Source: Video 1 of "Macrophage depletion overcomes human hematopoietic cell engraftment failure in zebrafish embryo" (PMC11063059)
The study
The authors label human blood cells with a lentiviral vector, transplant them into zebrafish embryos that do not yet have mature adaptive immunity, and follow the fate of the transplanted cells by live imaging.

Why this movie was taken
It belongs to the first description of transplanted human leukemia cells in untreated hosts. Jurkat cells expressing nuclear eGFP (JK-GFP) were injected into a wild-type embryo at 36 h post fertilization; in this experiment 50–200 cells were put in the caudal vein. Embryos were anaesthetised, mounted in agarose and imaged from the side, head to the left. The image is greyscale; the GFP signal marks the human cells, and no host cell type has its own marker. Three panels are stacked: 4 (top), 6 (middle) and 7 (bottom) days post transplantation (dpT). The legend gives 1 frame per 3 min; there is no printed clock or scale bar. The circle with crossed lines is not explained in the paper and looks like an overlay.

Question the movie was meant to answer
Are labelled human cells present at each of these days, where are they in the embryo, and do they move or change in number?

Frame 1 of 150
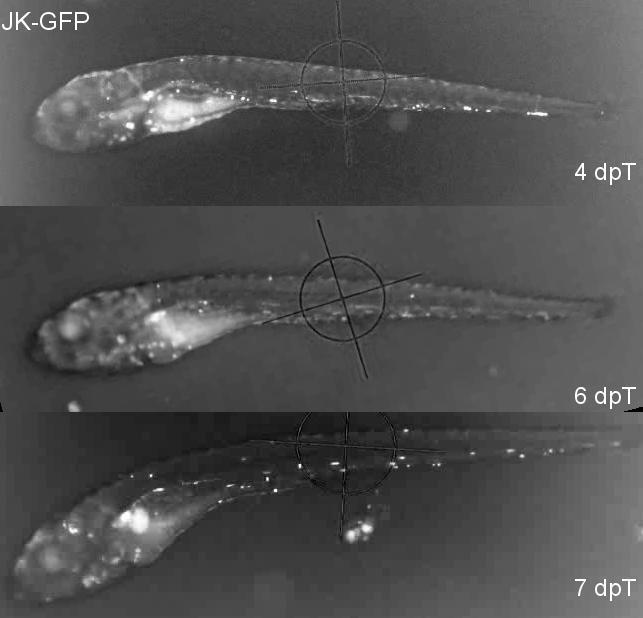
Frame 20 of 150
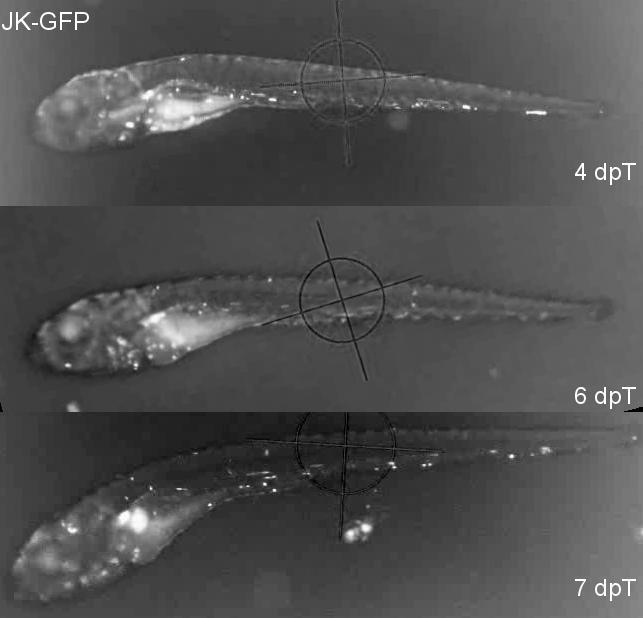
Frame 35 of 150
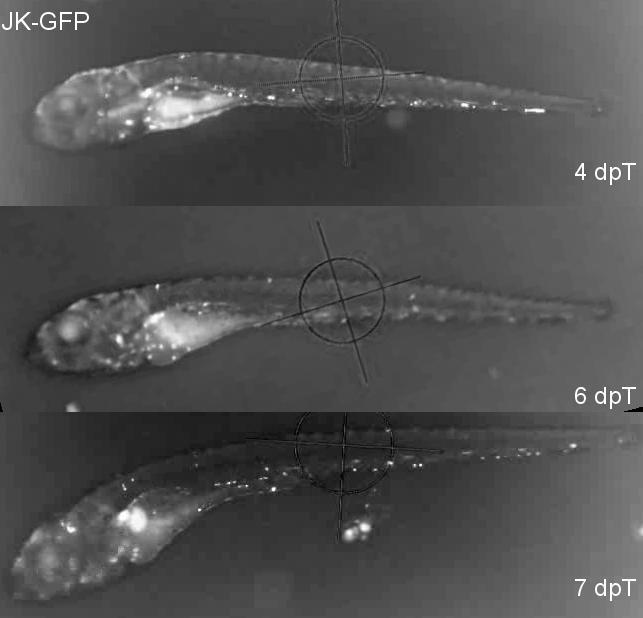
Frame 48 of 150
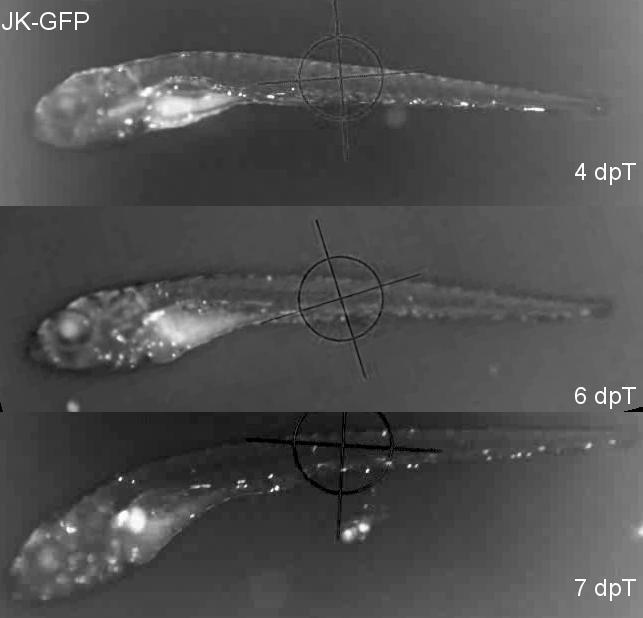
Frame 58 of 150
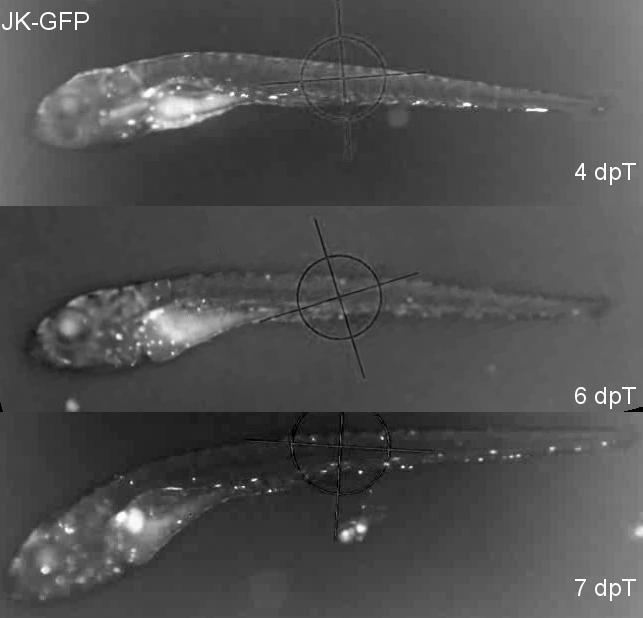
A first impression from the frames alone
Tail spots advance headward by similar small steps, almost like a conveyor, past fixed neighbours. Seen: in successive recorded images several ventral tail spots move toward the head by similar small amounts, keep much of their spacing and pass a spot that does not move. The larva itself drifts much less than these spots. Established: blood in the caudal and cardinal veins returns toward the heart. Inference: independently crawling leukemia cells should differ in speed, pause and reverse. A shared step could instead mean that a very slow venous stream, for example a weakened circulation under anaesthesia, carries loosely held cells, or that cells roll along the vein wall. This reading competes with the notes' preference for crawling. It would change the movie's meaning from active migration to passive drift with selective adhesion.

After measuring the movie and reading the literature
Leukemia cells in tail are carried by blood
In one fish larva, seven days after transplant, human leukemia cells move headward along the belly side of the tail and tailward along a lane just above it, as blood would carry them; the slow look probably comes from a wrong image interval in the movie legend, which could not be checked.

What could not be tested comes first: the movie has no true timestamps and no vessel or flow marker, and a test for a shared arterial pulse failed on the stricter tracks (p 0.68).

The first reader saw ventral tail spots of the 7 dpT larva step headward past a fixed neighbour. That is real in this one larva. About 16 different images lie behind the 150 frames. After removing drift, ten ventral tracks give 80 steps, all headward, mean 4.7 px. They hold 90 spots, against at most 15 after shuffling image order and none in the mirror direction. They cover 73 of 110 bright spots in the lane; the rest are unlinked. 'Similar steps' is only roughly true: track means run from 3.5 to 6.5 px, and neighbours share changes weakly (r 0.24).

Just above, other spots go tailward at about 17 px per image: 35 of 86 candidates in chains, none headward. This lane is less secure, because a looser gate did not beat its shuffle. One spot appears to turn round at the tail tip. Headward below and tailward above matches the established vein and artery, so transport by blood is much the best reading for the tracked cells. Crawling cells would not sort themselves like this.

The reader's further idea, a very slow or weakened stream, depends on the legend's one image per 3 minutes. I think that interval is probably wrong. Tracked artery spots are stretched along the vessel (5.5 against 3.7 px), not across it, with dimmer peaks and equal total light, as motion blur would make them. Some trunk spots are long streaks beside round cells. At 3 minutes per image this would need exposures of many seconds. The same legend says 'Real-time imaging', and '1 frame/3 min' also misfits Video 3's clock. Against it: length does not follow each cell's own step, the fixed spot is 4.8 px long, and an automatic search found few clean trunk streaks. So a slow stream at the stated interval keeps about 15%.

The paper already says that these cells 'actively circulated in the vascular system' and cites this movie; Fig. 2D shows bright lines along vessels at 7 dpT, and Fig. S2 shows the commoner loss of cells. A published study measured another human leukemia line circulating in zebrafish at 194 um/s (PMC7411039). No new biology is left. What remains is a caution: taken at face value, the legend's interval would turn blood flow into apparent migration at roughly 9 um per minute.

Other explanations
1) Independent crawling at a true 3-min interval (~4%). For: ~28 um per 3 min (~9 um/min, on an assumed ~6 um/px) is within general T-cell speeds. Against: direction sorted by lane, ~34 um/min in the dorsal lane, 0 reversals. Video 2's one cell marked as migrating (n = 1) covers roughly 17 um in 48 min after local drift, ~1 um per 3 min.
2) The reader's very slow or weakened stream at a true 3-min interval (~15%). Same direction pattern; cannot be excluded without timestamps. Against: the blur evidence under B.
3) Rolling or wall-slowed cells within faster flow (~10% as a contributor). For: unequal track speeds, one slowing cell, fixed spots. Untested: no flow marker.
4) Drift or registration artefact (<1%): larva drifts ~0.5 px per image one way; lanes move in opposite directions.
5) Aliasing, one cell mistaken for the next: ~3% in the vein (0 mirror chains), perhaps 10% in the artery, where the loose gate failed its shuffle and most spots stay unlinked.

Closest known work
PMC11063059 (opened): source, already states active circulation; left over: direction, step sizes and the doubtful interval. PMC7411039 (opened in passages), nearest independent paper: human OCI-AML3 leukemia cells in zebrafish tracked by light-sheet, circulatory paths, passive spread by flow, intravascular speed 193.6 +/- 44.09 um/s. Same: human leukemia cells carried round the vessels. Differs: cell line, known clock, real speeds. PMC1955438 (opened in passages): host blood cell velocity in the dorsal aorta at 2 days, peak 0.25 cm/s, 0.15 cm/s in 500 uM tricaine. PMC8222393 (abstract only): flow and tumour cell arrest. New biology left: none.

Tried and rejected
Arterial pulse synchrony: failed on strict tracks (p 0.68), dropped. Loose arterial gate: no better than shuffle. Straight-line lane split mixed lanes. Length against own step: no relation. Automatic trunk streak count: few streaks, contaminated by gut outline. My earlier exposure fraction of 0.3-0.7 is withdrawn: artery and trunk disagree. Orientation of intersegmental spots was contaminated by the crosshair. Failed runs: a check (partly), a check (no output; redone as). Part of the paper was read before measuring was complete.

